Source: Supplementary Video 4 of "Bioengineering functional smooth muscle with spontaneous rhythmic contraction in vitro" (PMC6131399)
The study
The authors try to keep mouse intestinal smooth muscle cells and interstitial cells of Cajal (the gut's pacemaker cells) functional in culture, by growing them on mitomycin-treated STO mouse embryonic fibroblasts as feeder cells.

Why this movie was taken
It examines the cells on a scaffold meant as an implantable tissue. An unsorted mixture of cells from the intestinal muscle of newborn C57BL/6 mice (ISMC Mix) was cultured for 8 weeks on an STO-seeded sheet of aligned electrospun poly(3-caprolactone) fibres, in FBS medium for the first 4 days and then F12 medium. Green is GFP carried by the ISMC Mix cells; it marks these cells and is not a calcium sensor. The STO cells carry no GFP. Single panel, widefield fluorescence, showing the whole scaffold. Scaffolds were cut as rectangles of about 8 × 6.5 mm, long edge along the fibres. The methods give 5 frames per second for recordings of culture movement; playback speed is not stated. No clock or scale bar.

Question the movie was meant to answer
Does the cell-seeded scaffold change in shape, size or position during the recording, and if so, with what timing and in which direction?

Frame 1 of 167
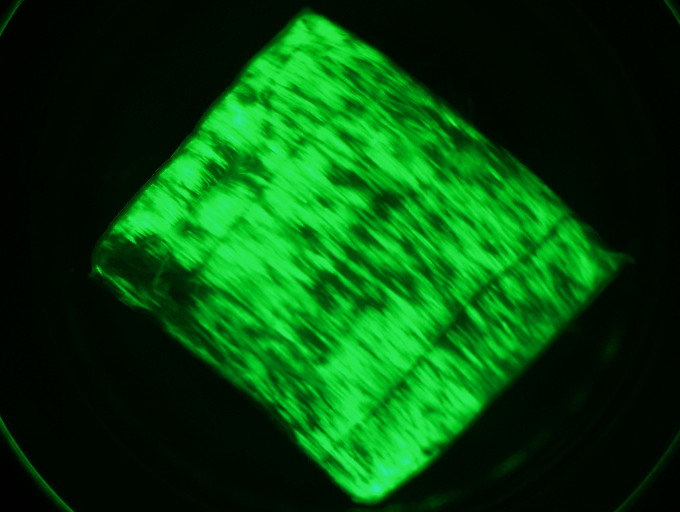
Intestinal muscle cells from newborn mice have populated this fibre sheet and, after 8 weeks, lie as a dense, aligned layer. GFP marks every cell type in the mixture, so it cannot separate smooth muscle from interstitial cells of Cajal (ICC). The GFP-bearing tissue forms long parallel streaks along the longer edge of the sheet, the fibre direction, which suggests that the cells elongated by contact guidance, much as muscle cells align within a gut muscle layer. Darker gaps, a nearly empty corner and a dark line across the fibres near one short end hold few GFP cells; unlabelled STO feeders may occupy them, and the line could be a crease.

In the intact gut, ICC generate rhythmic slow waves through calcium release and Ano1 chloride channels. The depolarization spreads through electrical coupling to smooth muscle, opens L-type calcium channels and drives actomyosin shortening.

The movie asks whether this tissue can pull together strongly enough to move its polymer support. Aligned cells should pull mainly along the fibres, so rhythmic shortening or bending on that axis would suggest coordinated contraction, whereas drift of the whole sheet would not. The sheet is now extended and roughly rectangular, but one frame cannot show whether its muscle is relaxed or contracted.

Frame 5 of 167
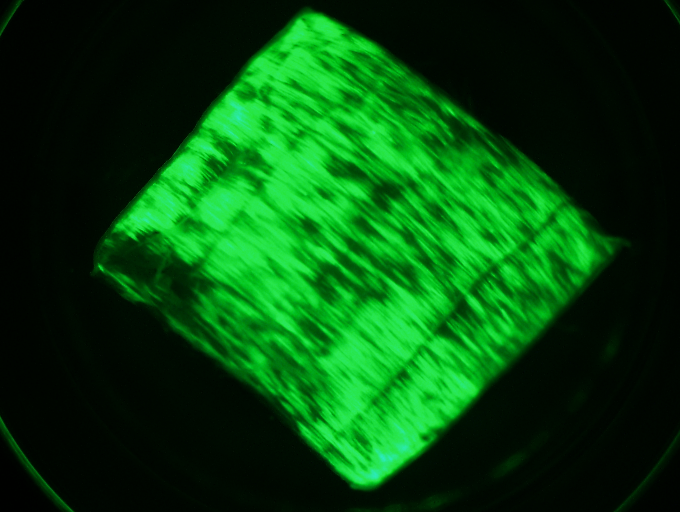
The muscle sheet has begun to pull on its scaffold. The short end beside the dark line moves steadily toward the opposite short end, which hardly shifts, so the sheet looks about 3% shorter along the fibres. Because one end stays put, as does the rim of the dish, drift of the whole sheet or the stage cannot explain this. The moving end also swings sideways, so the sheet is bending as well as shortening, and some of the apparent shortening could be the sheet tilting out of the focal plane.

The motion builds smoothly over four frame intervals, about 0.8 s if the stated 5 frames per second applies. That pace fits phasic smooth muscle, in which calcium entry activates myosin through light-chain kinase. Many aligned cells are probably pulling together, with the sideways swing reflecting uneven force or grip. Fluid motion could also bend the sheet, and one stroke cannot show rhythm or ICC pacing.

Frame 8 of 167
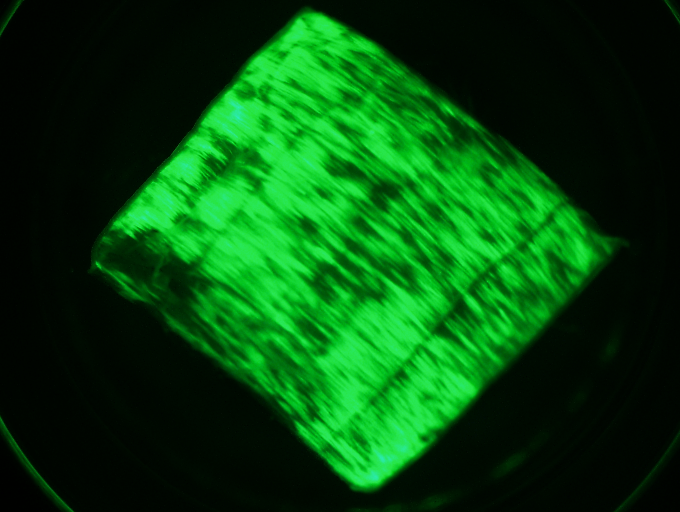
The muscle sheet reaches the peak of its first pull and has just begun to let go. The end beside the dark line still creeps inward for about one more frame interval, is at its shortest around frames 6-7, and by frame 8 has started back. The first re-extension is uneven: the side bearing the sparsely populated corner has regained about 1% of its length, while the opposite side is still at full shortening. The sparse corner also eases outward along the fibres, whereas the other corner of that end stays put.

The turnaround suggests that active force briefly balances the elastic resistance of the bent polymer and then falls below it. There is no long hold: the sheet stays near peak shortening for only two or three frames, about half a second at 5 frames per second. In gut muscle the slow-wave plateau can sustain calcium entry for a second or more, so cross-bridges here probably detach soon after calcium begins to fall. A sheet pushed by fluid could also coast to rest and drift back, so a full recoil and repeated strokes are needed to show relaxation and rhythm.

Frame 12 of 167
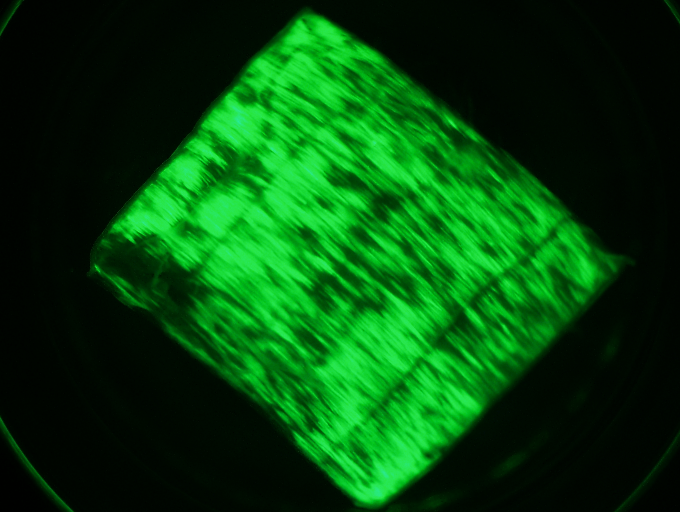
The muscle sheet relaxes and its scaffold springs back through most of the return stroke. The end beside the dark line swings away from the nearly fixed opposite end, so the sheet regains roughly 3% of its apparent length along the fibres. It also reverses its earlier sideways swing. The recoil is fastest around the middle and slows by the end, spanning about 0.8 s at 5 frames per second.

The aligned cells at the moving end also come into clearly sharper focus, much more than those at the quieter end, so the moving end had probably lifted or tilted; bending therefore accounts for some of the apparent shortening.

Smooth muscle can only pull, so the elastic polymer probably does the re-extending as calcium is pumped out and myosin light-chain phosphatase lets cross-bridges detach. Pull, brief turnaround and recoil on one axis fit a phasic contraction better than a one-way fluid push, although oscillating fluid remains possible. One cycle still says nothing about ICC pacing.

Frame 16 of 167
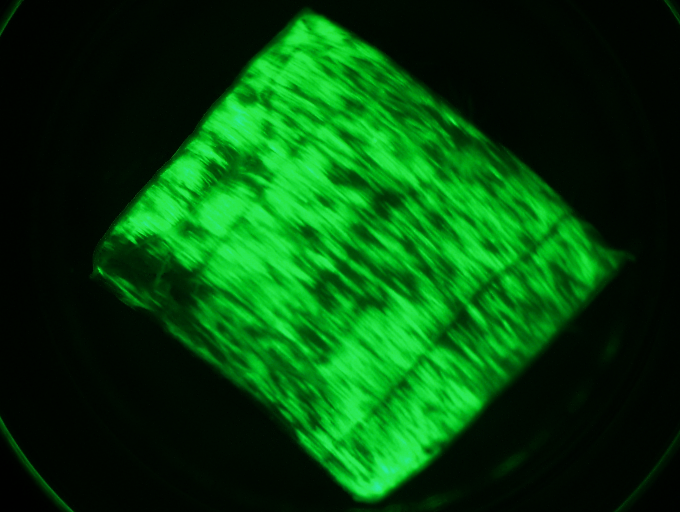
The muscle sheet rests in its extended state and then begins a second pull. The re-extended end beside the dark line stays nearly still for about two frame intervals, so the recoil had finished and the tissue was between contractions. It then starts gently toward the opposite end and, in the last interval, moves faster and swings sideways, as in the first stroke. The sheet loses about 1% of its apparent length, unevenly across its width (nearly none on one long side, close to 2% on the other). The sparse corner at the opposite end edges inward too, as if the aligned cells were drawing both ends together, which a one-way fluid push would not readily do.

During the rest, calcium was probably low and myosin mostly dephosphorylated until a new depolarization reopened L-type channels across many coupled cells. The first stroke was already under way at frame 1, and frame 16 catches the second at a similar early stage, so the strokes start about 15 frames apart, or 3 s at 5 frames per second. That interval could reflect ICC slow waves, but two onsets cannot establish a rhythm, and self-excited smooth muscle remains possible.

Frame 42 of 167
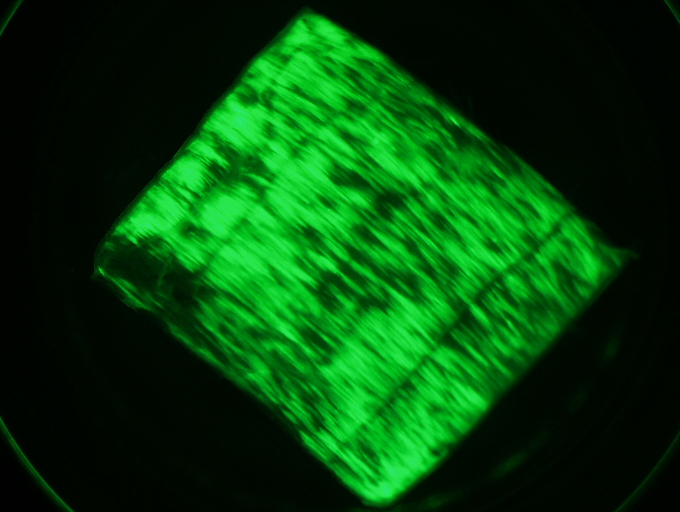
The muscle sheet now beats repeatedly. It completes the second pull (shortest near frame 21), relaxes fully, contracts a third time (shortest near frame 37) and re-extends. Fully extended and still, the tissue rests for about four frames around frame 28. The end beside the dark line then draws toward the opposite end over about seven frames, leaving the sheet about 5% shorter, and takes another six or seven to return. The feeder-supported cells therefore still relax fully, with no residual shortening. At full contraction the edge near one corner of the moving end rounds and brightens, so that corner probably curls or tilts.

The third pull starts around frame 30-31, some 15-16 frames after the second. The spacing is thus fairly regular, about 3 s at 5 frames per second, or roughly 20 per minute. That is only about half the 37 per minute at which slow-wave contractions run in isolated mouse intestine [PMC7817771], so if ICC pace this tissue they run slower here. A rest between similar strokes suggests a pacemaker recovering and then recruiting coupled muscle, and makes chance fluid motion less likely. ICC are plausible drivers, but GFP cannot distinguish them from self-excited muscle.

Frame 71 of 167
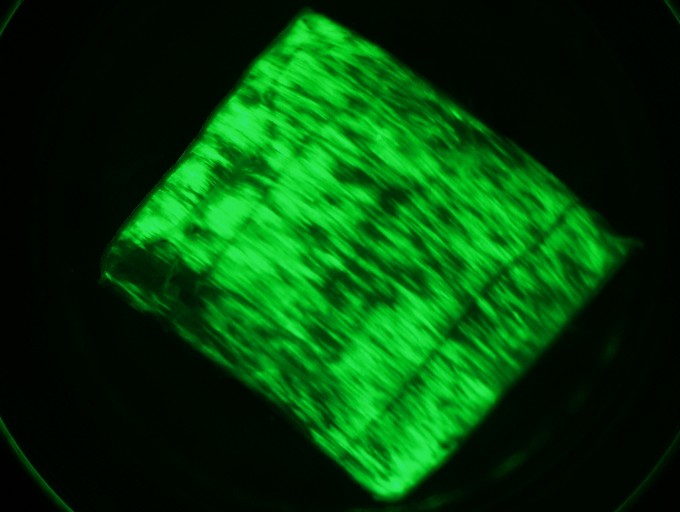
The muscle sheet keeps its rhythm and still relaxes nearly to full length after each beat. After a fourth pull, shortest near frame 52, it rests extended around frames 58-60, draws the end beside the dark line inward to peak shortening near frames 65-67, and has largely recoiled by frame 71. This fifth pull peaks about 29 frames after the third, which fits two cycles of about 15 frames, still near 20 per minute at 5 frames per second. The nearly constant spacing suggests a pacemaker with a stable recovery time, although ICC remain only a plausible source.

The scaffold now lies about 1.5° round from its direction at frame 42, with little loss of length. The turn is already there when the sheet is fully extended and at rest, so it is not just unfinished recoil: the loose sheet probably slips a little with each sideways swing. The corner of the moving end again brightens at peak shortening, and the rest of the sheet brightens more weakly; because GFP does not report calcium, this fits curling, tilting or compaction of the tissue rather than a calcium rise.

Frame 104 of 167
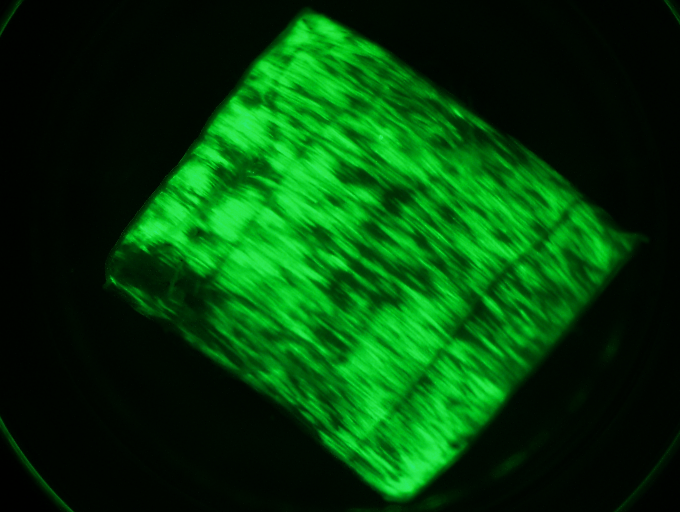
The muscle sheet keeps beating and relaxing fully, while the whole scaffold creeps slowly round in the dish. It rests extended at frames 87-89, reaches peak shortening near frames 95-97 and is re-extended by about frame 102. That peak falls some 30 frames after the last one described, fitting two cycles of about 15 frames, still near 20 per minute at 5 frames per second. The pacemaker therefore shows no slowing, and the muscle still shortens the sheet by about 5%, only slightly less than in the strongest earlier beats; the pacemaker's identity remains open.

The extended sheet is now turned about 1° further, pivoting near one corner of the quieter end, and its sparse corner has shifted too. The turn follows the sideways swing of each pull and persists at full length, which again favours slippage. Each asymmetric pull probably shifts the loosely held scaffold slightly, and elastic recoil does not quite reverse it, producing a ratchet-like creep; fluid drift could contribute.

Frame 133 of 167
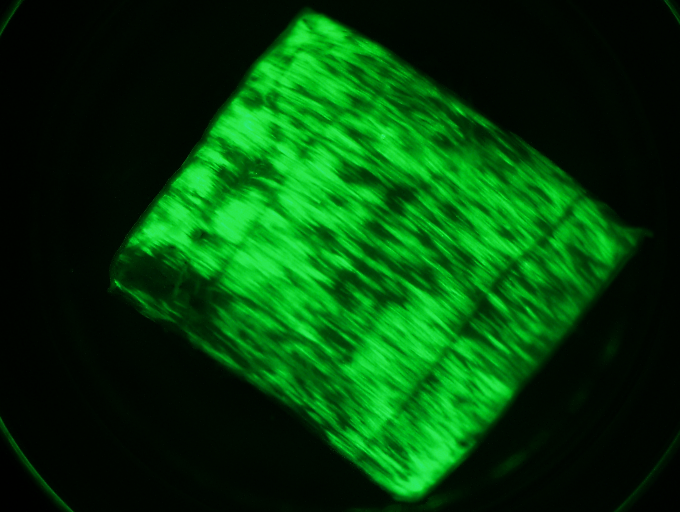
The muscle sheet has gone through about two more complete beats without slowing, and each leaves the scaffold turned a little further. In the second beat the tissue lies extended near frames 117-119, pulls the end beside the dark line inward to peak shortening near frames 125-126, and has re-extended by about frame 132. That peak comes some 30 frames after the last one described, so each cycle again takes about 15 frames. Pull and recoil take similar times, about eight and seven frames, with the recoil if anything quicker, as might be expected if the stretched or bent polymer snaps back once cross-bridges let go.

The strokes are becoming lopsided. The long side running from the pivot corner now shortens by under 4%, less than in earlier beats, while the opposite long side still shortens by just over 5%. A general fall in force would weaken both sides, so weaker activation of one region, or a change in how that side is gripped or tilted, is more likely.

The extended sheet has kept its length but is rotated roughly 1° more, still pivoting near the same corner of the quieter end. The moving end holds still during the brief rest, then settles past its starting position after the recoil. That favours the ratchet explanation over steady fluid drift. Such regularity shows a robust, coupled rhythm, but cannot identify ICC as its source.

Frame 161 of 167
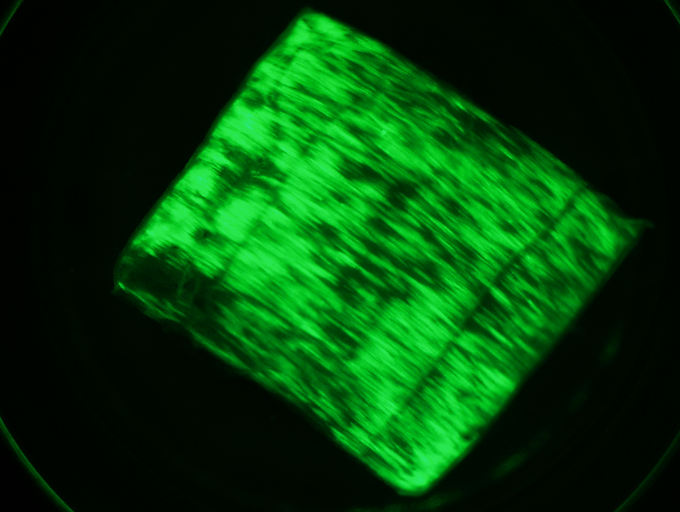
The muscle sheet is still beating at the same pace late in the movie, but its strokes have shrunk. In the latest beat the tissue lies extended at frames 147-149, draws the end beside the dark line inward to peak shortening near frames 154-156, and has largely re-extended by frame 161. That peak comes about 29-30 frames after the last one described, again fitting two cycles of about 15 frames, or 3 s each at 5 frames per second. The pacemaker therefore shows no drift, while mid-sheet shortening falls from over 5% in earlier beats to about 3.5%. Nearly all of the loss is on the long side running from the pivot corner, which now shortens little more than 2%; the other side keeps its 5% stroke. Timing and stroke size thus change separately, and uniform muscle fatigue is a poor fit.

The re-extended sheet has kept almost all its length but is turned about 1° more around the same corner of the quieter end. The sparse corner has moved with it, so the whole scaffold is turning, probably because asymmetric pulls make it slip.

Repeated pull and recoil imply coordinated activation, probably through electrical coupling, although the moving scaffold could also coordinate cells mechanically. Ano1 or Kit inhibition would test the role of ICC. Blocking L-type channels would show whether muscle drives the movement, but not who paces it: in chick gut organoids nifedipine silenced ICC calcium as well as contraction [PMC12373395].

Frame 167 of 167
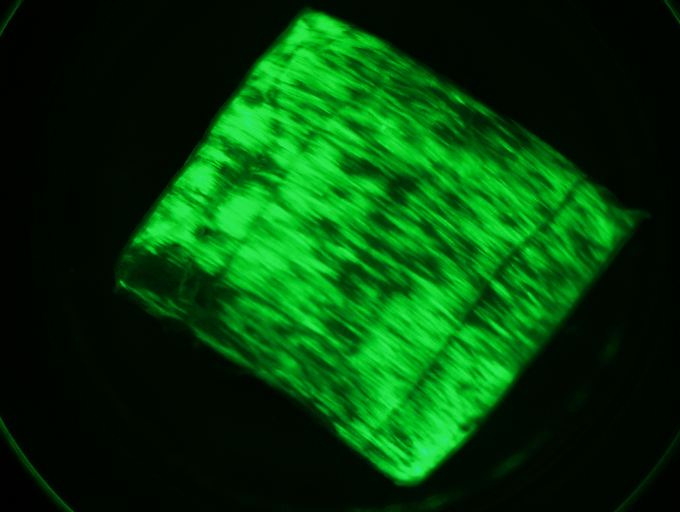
The muscle sheet finishes relaxing, rests briefly and starts one more pull, and the recording ends before this pull reaches its peak. The end beside the dark line lies extended and nearly still through frame 163. It then draws toward the quieter end and swings sideways, leaving the sheet about 2% shorter along the fibres. The quieter end hardly moves apart from a slight inward shift of its sparse corner, and the moving end brightens again as it curls or compacts.

This pull starts about 15 frames after the last one described, close to the moment the rhythm predicts. From the first to the last beat, spacing averages just under 15 frames, about 3 s at 5 frames per second. The brief rest probably reflects pacemaker recovery, followed by renewed calcium entry across coupled muscle.

Over the movie, then, the scaffold shortens and bends rhythmically along its fibres while turning slowly in the dish. Regular pulls with elastic recoil support coordinated muscle contraction, but whether ICC set the pace remains untested here.

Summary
Newborn mouse gut muscle cells, supported by feeder cells, form an aligned tissue that rhythmically pulls its elastic polymer sheet inward. In each beat, electrically coupled smooth muscle is probably depolarized; calcium entry then activates myosin, and shortening stores energy in the sheet. As calcium falls, the polymer probably re-extends the tissue. The first pull was under way at frame 1. Tracked landmarks show eleven pulls, shortest near frames 6, 21, 37, 52, 66, 81, 96, 111, 126, 141 and 155, and a twelfth in progress at frame 167. Each cycle averages 14.9 frames, about 3 s or 20 per minute if the stated 5 frames per second applies; that is about half the 37 per minute of slow-wave contractions in isolated mouse intestine [PMC7817771]. Pull (about eight frames) and recoil (about seven) take similar times. The sheet shortens about 5-6% in projection in the strongest beats and 3.5% in the last, then recovers its length to within 1%. Meanwhile it turns just over 5° around one corner. Whether interstitial cells of Cajal (ICC) set the pace is untested.

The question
Yes. The movie clearly shows rhythmic changes in position and outline, but only partly resolves the change in shape. About every 15 frames, the end beside the dark line moves toward the quieter end, along the fibres with a marked sideways swing, then returns (pull, frames 1-6; recoil, 7-13; late pull, 163-167). On an 8 mm scaffold the projected shortening is roughly 0.3-0.45 mm. It is uneven: the strip at and beyond the dark line shortens about 7-10% in projection on one half of the sheet, against 2-3% in the tissue behind it, and the moving end loses focus at each peak. Curling or tilting of the free end therefore accounts for part of it, so true shortening is uncertain. The moving end itself does not change width. Slow turning shows between the extended frames 13, 44 and 133. Rhythm, recoil and the still dish rim argue strongly for contraction, although no inhibitor was applied.

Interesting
First, the tissue keeps one rhythm, with no dropped beat, and its parts shorten within about one frame of each other. One dominant pacemaker, or several entrained ones, may drive it. I am confident of the regularity but not the source; calcium imaging combined with ICC labelling and Kit or Ano1 inhibition could test this. Drugs on the muscle alone would not settle it, since in chick gut organoids nifedipine also silenced ICC [PMC12373395]. The same GFP-bearing mixture in an ordinary dish (Video 3) also contracts repeatedly, at roughly 18-frame intervals, so beating does not need the scaffold.

Second, later strokes shrink while their spacing holds, and the loss is one-sided. The long side running from the pivot corner falls from about 6% to 2%, whereas the opposite side stays near 5%. That argues against uniform fatigue. Local loss of activation, or a change in grip or tilt as the sheet turns, would fit; I cannot tell which. Force and calcium measured separately on each side over longer recordings would tell.

Third, the sheet creeps around one corner in the direction of its swing. That corner may be caught or adhered, so that uneven pulls ratchet the sheet round. The turning is clear; the mechanism is only probable, as fluid drift could contribute. Freeing or pinning that corner, and blocking L-type channels to stop the beat, would separate these explanations.

